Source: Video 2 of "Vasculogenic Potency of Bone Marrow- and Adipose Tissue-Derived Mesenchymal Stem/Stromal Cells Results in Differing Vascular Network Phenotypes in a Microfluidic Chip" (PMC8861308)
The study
The authors co-culture human umbilical vein endothelial cells (HUVECs) with human mesenchymal stem/stromal cells from bone marrow (BMSCs) or adipose tissue (ASCs) in fibrin gel in a chip, and compare the vessel networks. HUVECs alone are the control.

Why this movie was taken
It is the bead flow test of the EC-ASC co-culture, in living cells at day 7. HUVECs express GFP (green); ASCs carry no stated label. Fluorescent 2 µm yellow-green beads, also green, were put into one medium channel, with a hydrostatic pressure difference between the two medium channels. A gel channel 1.3 mm wide, bordered by microposts, lies between them. HUVECs were also seeded into the medium channels at day 3 or 4. Methods state one image every 10 s for 3 min, but this file has only 13 frames, so its exact timing is unsure. ASC donor not stated; no scale bar visible in the frames shown.

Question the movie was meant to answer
Where do the beads go, relative to the network and the two medium channels, under the pressure difference?

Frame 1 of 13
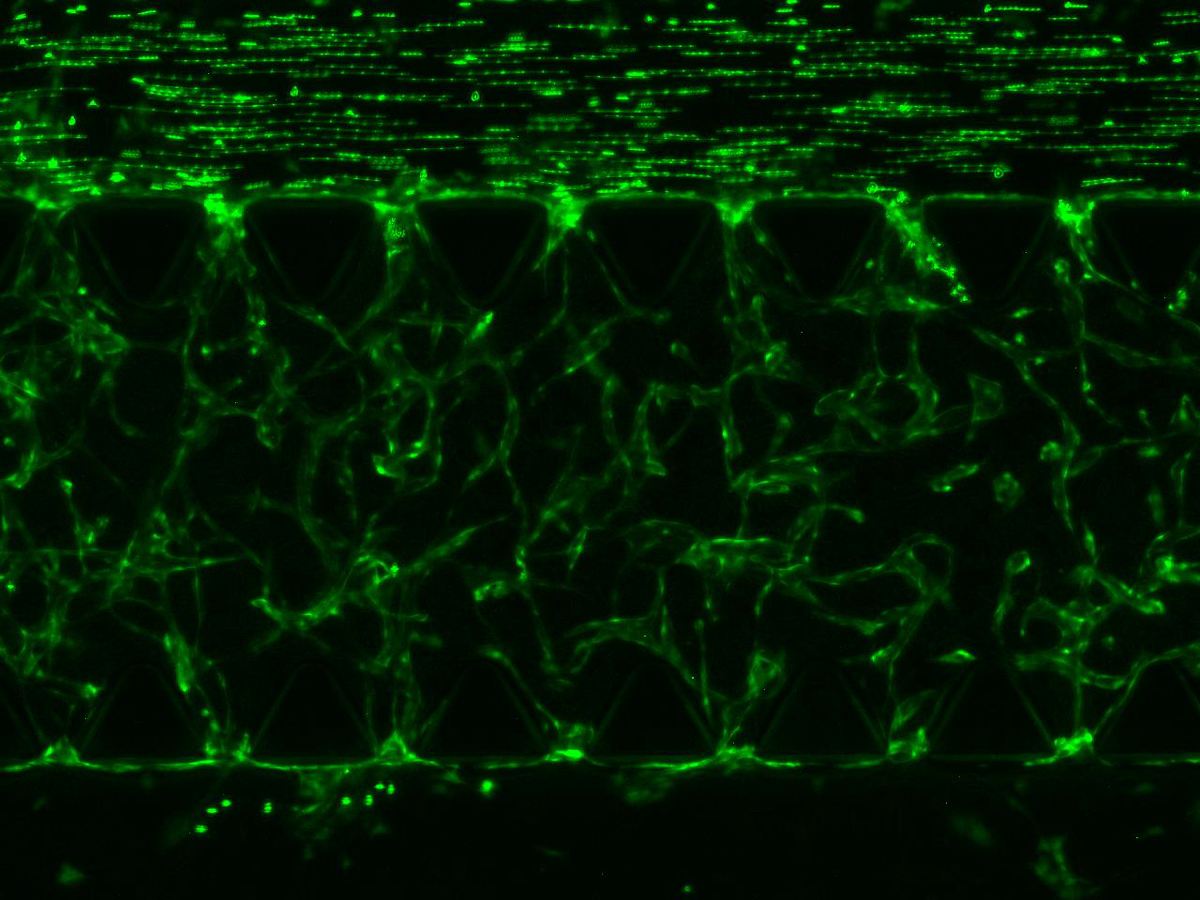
HUVECs have assembled a branched network in the fibrin gel between two medium channels, supported by ASCs that are unlabelled and so not seen here. In such co-cultures, stromal cells secrete angiogenic factors, help lay down basal lamina and can cover vessels as pericyte-like cells (PMC6209673). HUVECs later seeded into the channels should line the gel edges and join the network through the gaps between microposts. GFP outlines the endothelium but cannot prove a continuous lumen. The beads test that: at 2 µm they should hardly penetrate the fine pores of intact fibrin, so pressure should carry them across only through open, connected tubes, or through tears and leaks.

At day 7, endothelial cells line both gel borders and crowd into the gaps, from which slender branches enter the gel. Many segments join into loops, while others seem to end blindly or stand alone. Beads fill one channel, and their dotted trails, probably repeated exposures of moving beads within one image, show flow mainly along it. Some beads have gathered in gaps on that side, including a row beside one post, so they reach the vessel entrances. Nine bead-like spots near one gap in the opposite channel may already have crossed. Deeper in the gel above that gap, a thin faint line follows an oblique endothelial branch into a small loop. It could be a bead smeared by fast movement in a lumen or a thin cell process, and a single frame cannot decide.

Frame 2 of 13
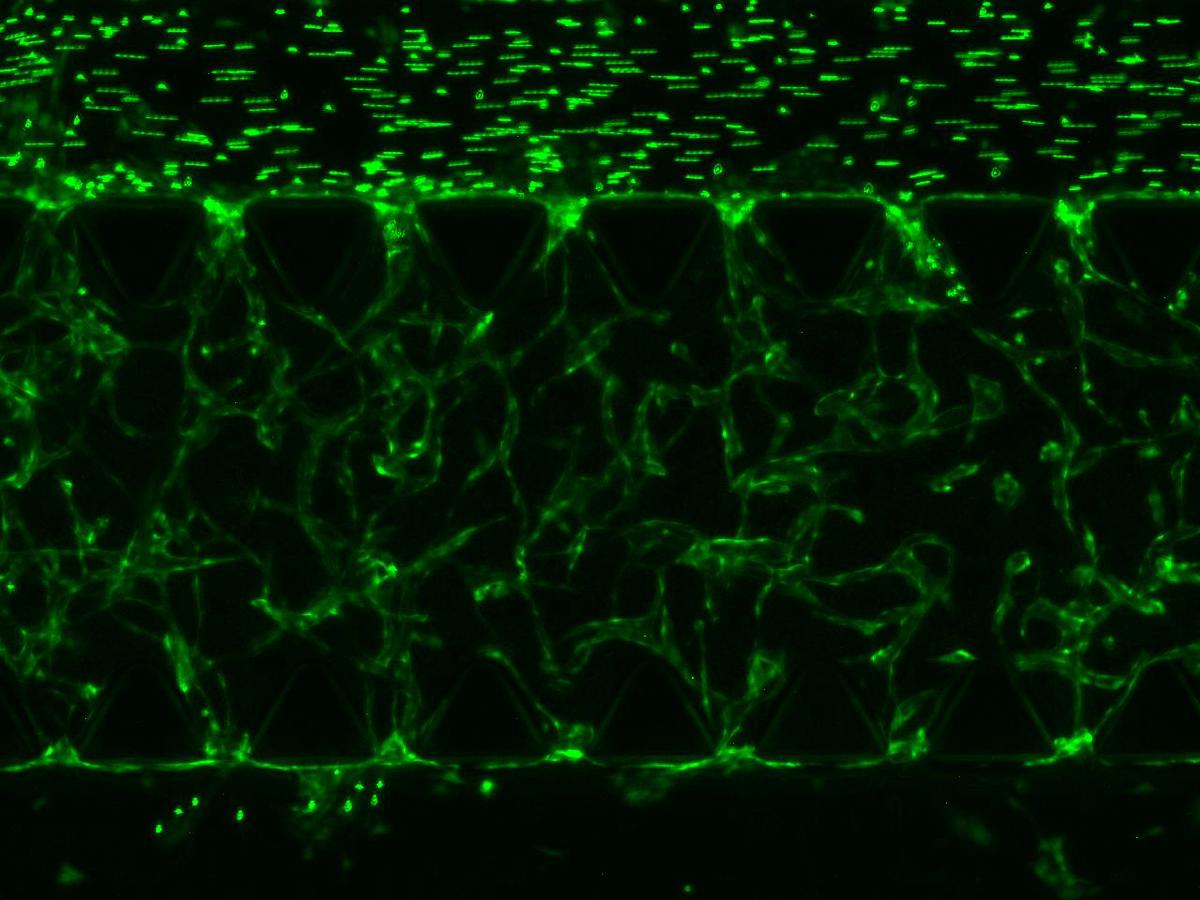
The bead-loaded channel is losing its lengthwise flow: the dotted trails have shortened to compact dashes with closely spaced spots. If the exposure pattern is unchanged, the beads have slowed, probably because the ends of that channel are approaching pressure balance after loading. That does not tell us whether the pressure across the gel has changed.

In the opposite channel, the bright spots near one gap have shifted along the channel in a loose group. The farthest from the gel border moved most, about 100 µm, and the nearest about 25 µm, as expected in slow laminar flow past a wall. This makes them suspended beads rather than attached HUVECs. The group has also grown from nine to ten beads, with one extra at its upstream end nearest the gap, so a bead has probably just left the network there, though its exit was not caught.

The faint line in the oblique endothelial branch above this gap is gone, which favours a bead passing through a lumen over a cell process. The endothelial branches keep their shape, so the network is a fixed conduit on this timescale. In the crowded entrance, a short streak beside the post has gone and the end of the row holds one more bead, so beads there still creep inward.

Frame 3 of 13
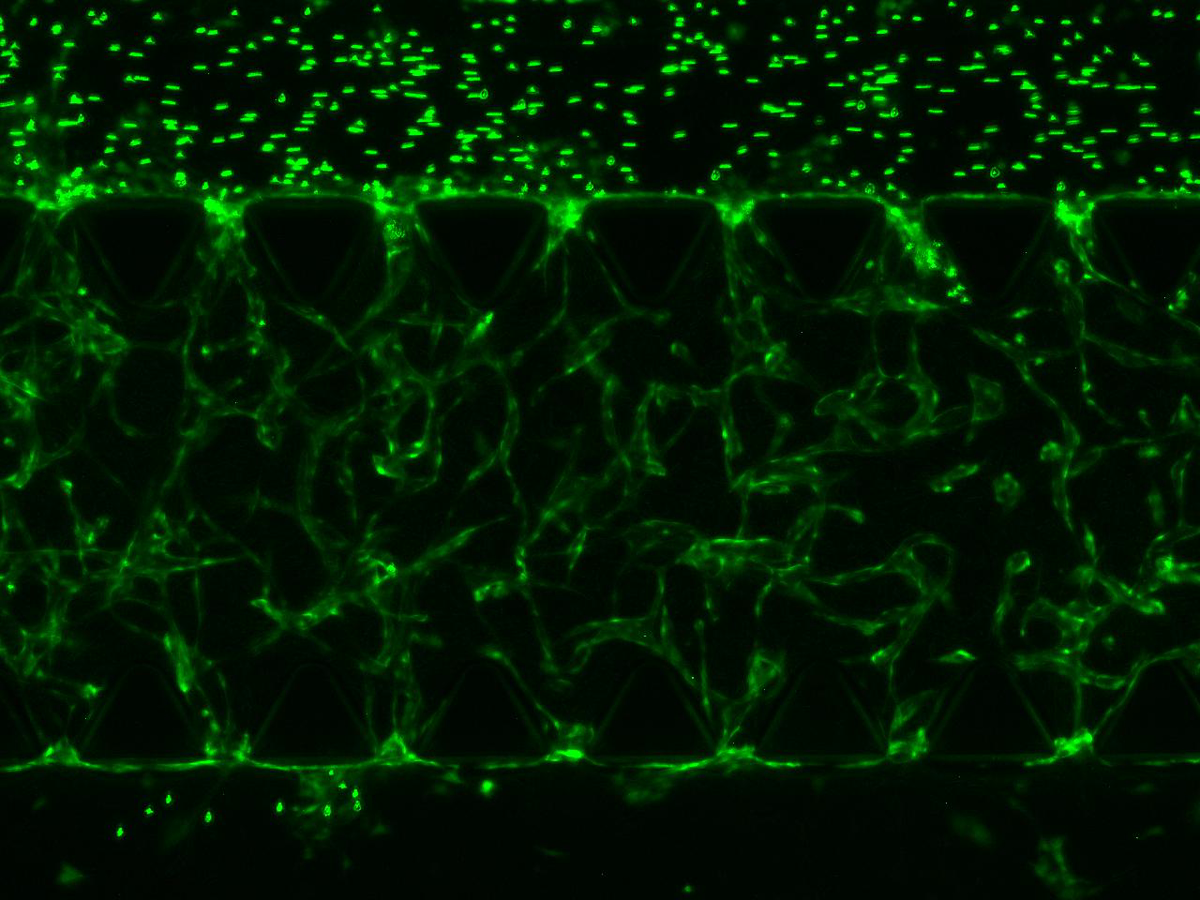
The lengthwise flow in the loaded channel keeps decaying. Trails are now short dashes in mid-channel and near-points along the endothelium-lined gel border, the gradient expected of laminar flow slowed by a wall. This fits the two ends of that channel approaching balance. With sideways sweep fading, a cross-gel pressure difference could steer more beads toward the gaps. Beads do cluster at some gap mouths, but a net inward stream is not yet clear.

In the opposite channel, the same loose group of ten beads has drifted on in the same direction, again faster away from the border, as suspended beads would. Their number has not risen, so no fresh exit from a vessel is evident in this interval.

The clump of beads in one entrance thickens, while the row beside the post holds its place, so these beads are probably lodged in narrow or blind segments and others collect behind them. The endothelial branches are unchanged, and none shows a bead in transit.

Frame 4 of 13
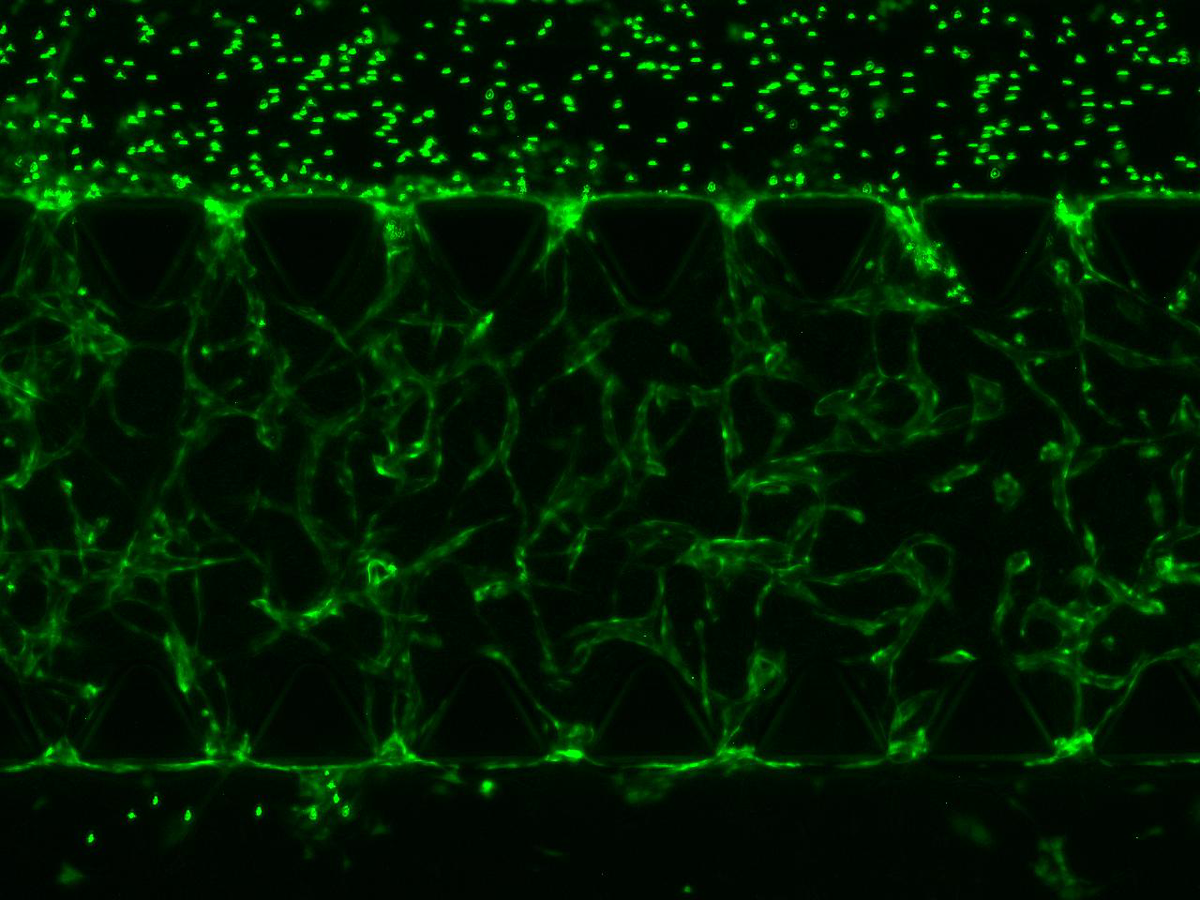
The network is now carrying beads through its interior. The small endothelial loop in the far half of the gel holds a hook-shaped streak, and a second short streak lies in the oblique branch leading into it, along the line that was marked in the first frame. Sharp, curved traces that follow the vessel course and appear for one frame are what fast beads in a lumen would leave. A focus change would brighten the whole neighbourhood instead. The branches leading from this loop toward the gel border are still empty of beads.

The flow along the loaded channel keeps slowing. Mid-channel beads now leave only short dashes and those beside the endothelium near-points, which fits the ends of that channel approaching balance and does not mean that pressure across the gel has gone. A streak just inside the entrance with the lodged clump points into the gel, so medium and beads are drawn into that entrance too, although the clump and the row beside the post stay lodged.

In the opposite channel, the same ten beads have drifted farther along, still fastest away from the border. That medium is still moving lengthwise, but no new exit is evident. The network keeps its shape.

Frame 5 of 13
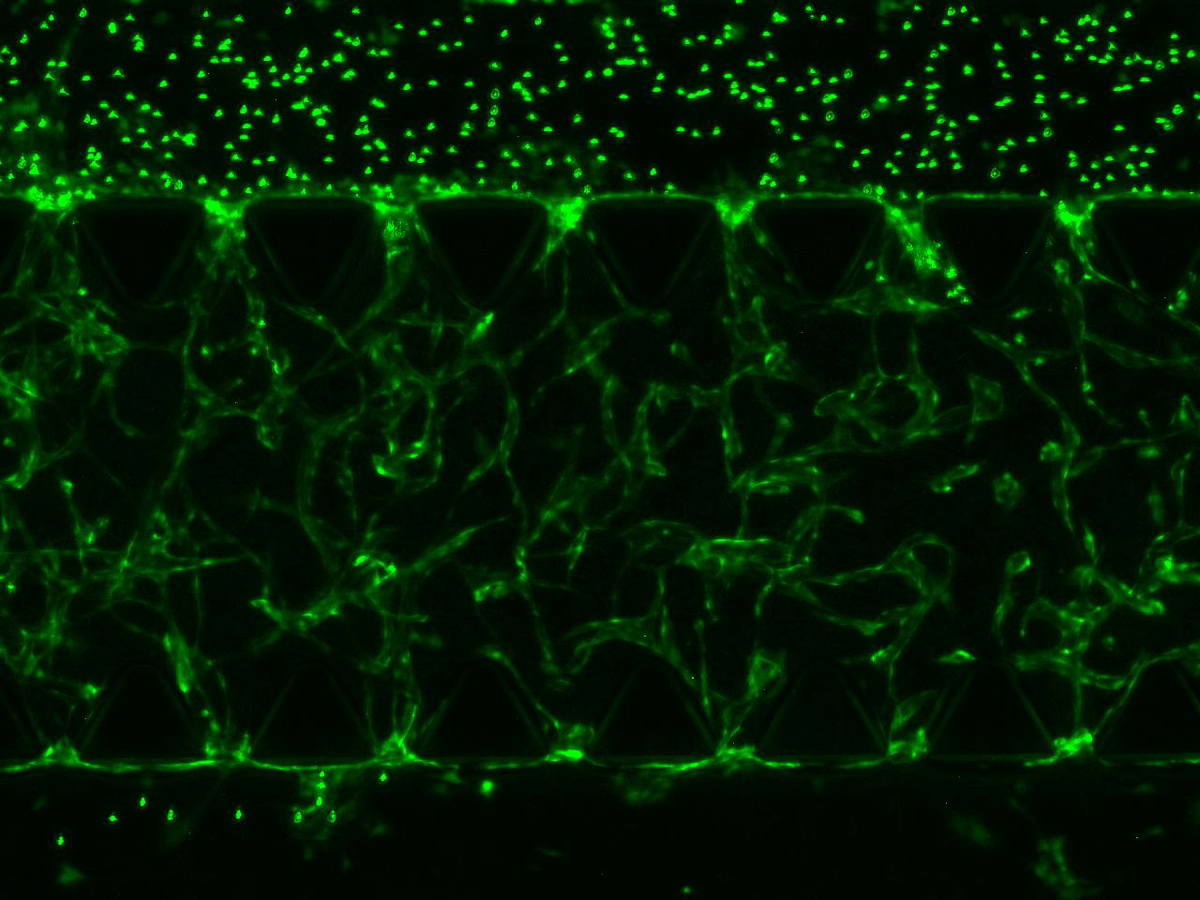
The network has delivered a bead to the opposite channel. A new bead sits just outside one endothelium-lined gap there, and a thin curved streak runs inside the endothelial branch down to this gap, as a second bead moving quickly toward the exit would leave. The original ten have drifted on, and nothing upstream along the border lay close enough to have drifted there in one interval. The small loop deeper in the gel has lost its hook-shaped streak but holds a shorter bright mark where the oblique branch joins it, so this branch and loop are probably part of the route. No bead was followed between loop and gap, and a leak beside the vessel remains possible.

On the loaded side, a streak ending in a bright spot appears inside a branch descending from an entrance one gap along from this outlet, so beads are entering the network there. In the entrance with the lodged clump, the earlier streak has gone and a bead has appeared deeper in that gap, so this entrance too takes in beads.

Beads in the loaded channel are now near-points. Lengthwise flow has become too slow to smear them within one exposure, although they still seem to drift between frames in the same direction as beads in the opposite channel. The endothelial branches keep their shape.

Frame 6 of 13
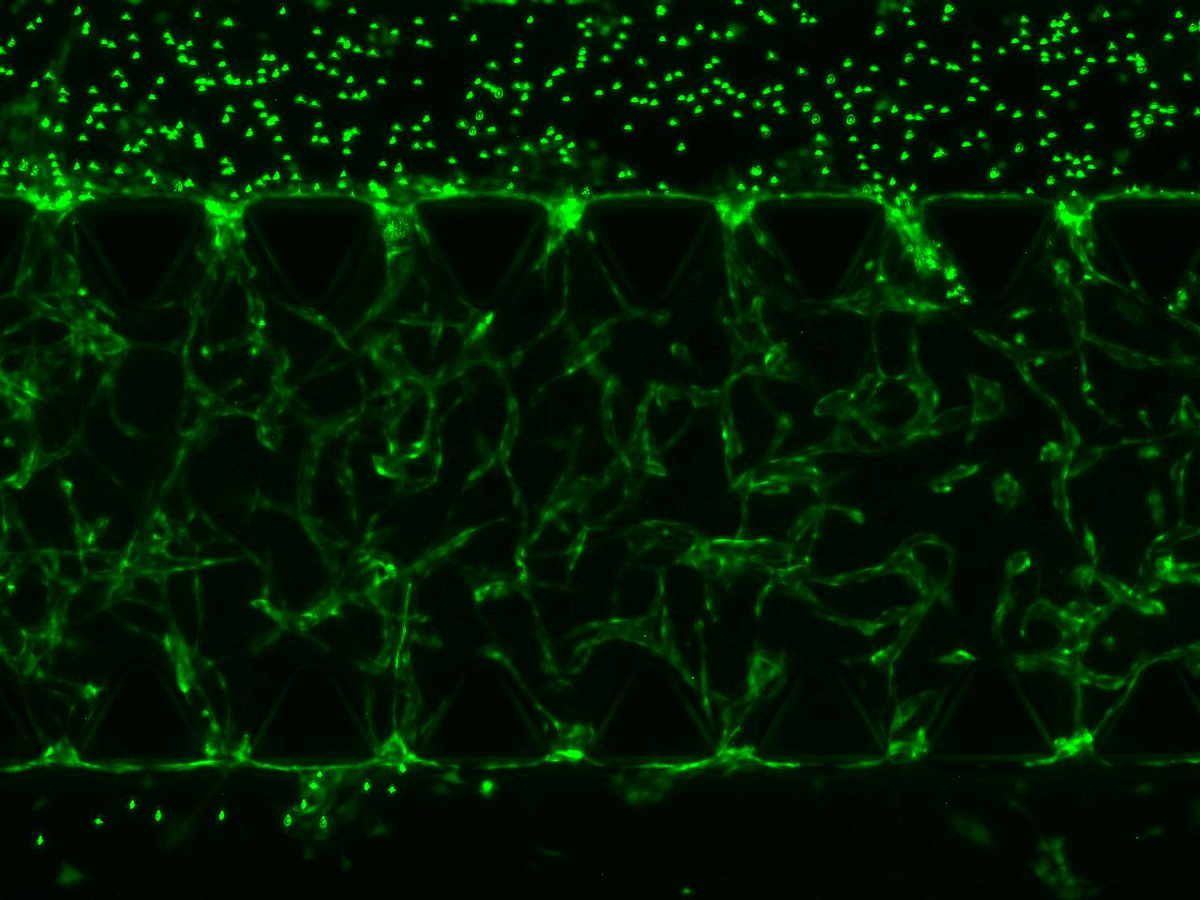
The network is clearly carrying beads to one outlet. A thin, straight streak, about 200 µm long, runs inside the endothelial branch that descends toward the gap where beads have been emerging, as expected if a bead moved quickly along an open lumen during the exposure. Just outside this gap, two more beads have appeared in the opposite channel, one of them right at the border, while the first has drifted on behind the original group. Repeated exits at one gap, with streaks leading to it, make a vessel route much more likely than a random leak. The short bright mark at the loop above has gone, as a passing bead's would.

On the loaded side, a bright, elongated bead trace lies inside the entrance one gap along, at the head of the branch that held a streak last time. Beads are therefore still feeding into that branch, which is a likely start of the route, although the stretch between it and the loop has shown no bead.

With lengthwise flow much reduced, beads in the loaded channel are gathering at the mouth of the gap holding the lodged clump. This fits slow inward drift, but the deeper beads there hardly move, so that entrance probably ends blind or narrows. The endothelial branches themselves are unchanged.

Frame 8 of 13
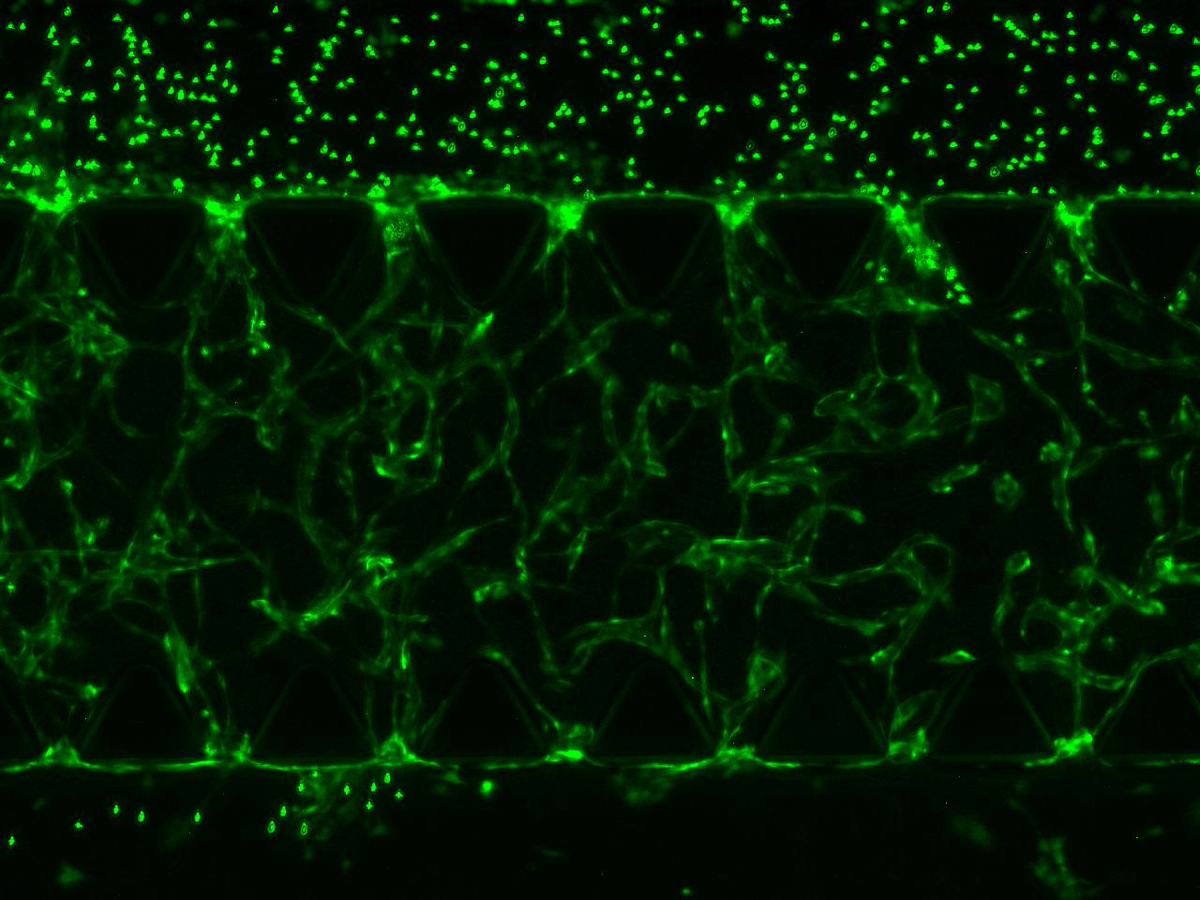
The network is now delivering beads repeatedly through the same outlet. Just outside the gap, the recently emerged beads rise from three to five and then hold at five, while the older group drifts on along the channel. By the end, a short bright trace lies in the endothelial branch above the gap and others lie in the loop and the oblique branch leading into it, so three parts of one route carry beads within a single frame. Beads therefore follow one another through the same lumen, singly or in small groups.

The upstream supply shows itself as well. A long, thin streak runs from the entrance one gap along on the loaded side down the full length of a descending branch, then a second streak follows the same branch. This branch is an open lumen fed from the loaded channel, and the likely start of the route. One bright spot stays behind partway down, probably a bead lodged against the wall, but streaks continuing past it show that the lumen was not blocked. The stretch between this branch and the oblique one still shows no bead, so the middle of the route remains inferred.

The entrance with the lodged clump gains a bead but shows no clear onward transport, and the endothelium keeps its shape. Flow therefore probably favours a few low-resistance, connected lumens, with pressure across the gel persisting.

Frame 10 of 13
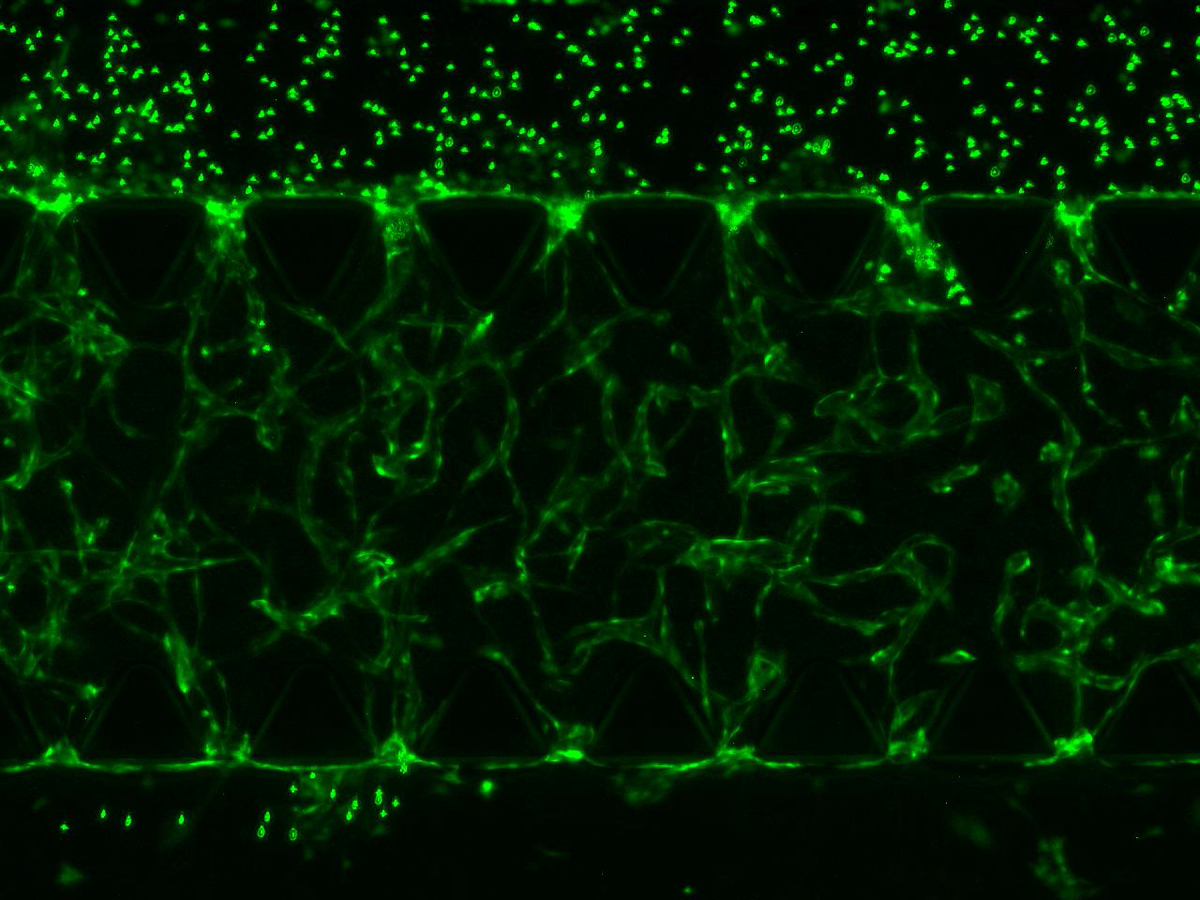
The network keeps delivering beads through the same outlet. The loose group just outside it grows from five to about eight while older beads drift on along the channel, and one of these beads sits right at the endothelium-lined mouth. A thin streak appears in the branch above and is gone by the end, when an arched streak fills the top of the loop instead. Beads thus light up successive parts of the same route at different moments, which supports fast transit by single beads or small batches through an open lumen.

In the supply branch on the loaded side, the lodged bead keeps its place, and the branch first looks quiet and then holds a faint thin streak from its entrance down toward the lodged bead. That branch therefore stays open and is still taking in beads. No trace joins it to the oblique branch, so this link remains inferred.

Beads gather and shift inward at the mouth of the clogged entrance, and one spot deeper inside brightens, yet the leading beads stay put, so accumulation behind a narrow or blind end still fits. The other outlets show no clear release, and the endothelium keeps its shape. Transport remains concentrated in very few perfused routes, driven by persisting cross-gel pressure, while lengthwise flow in both medium channels fades.

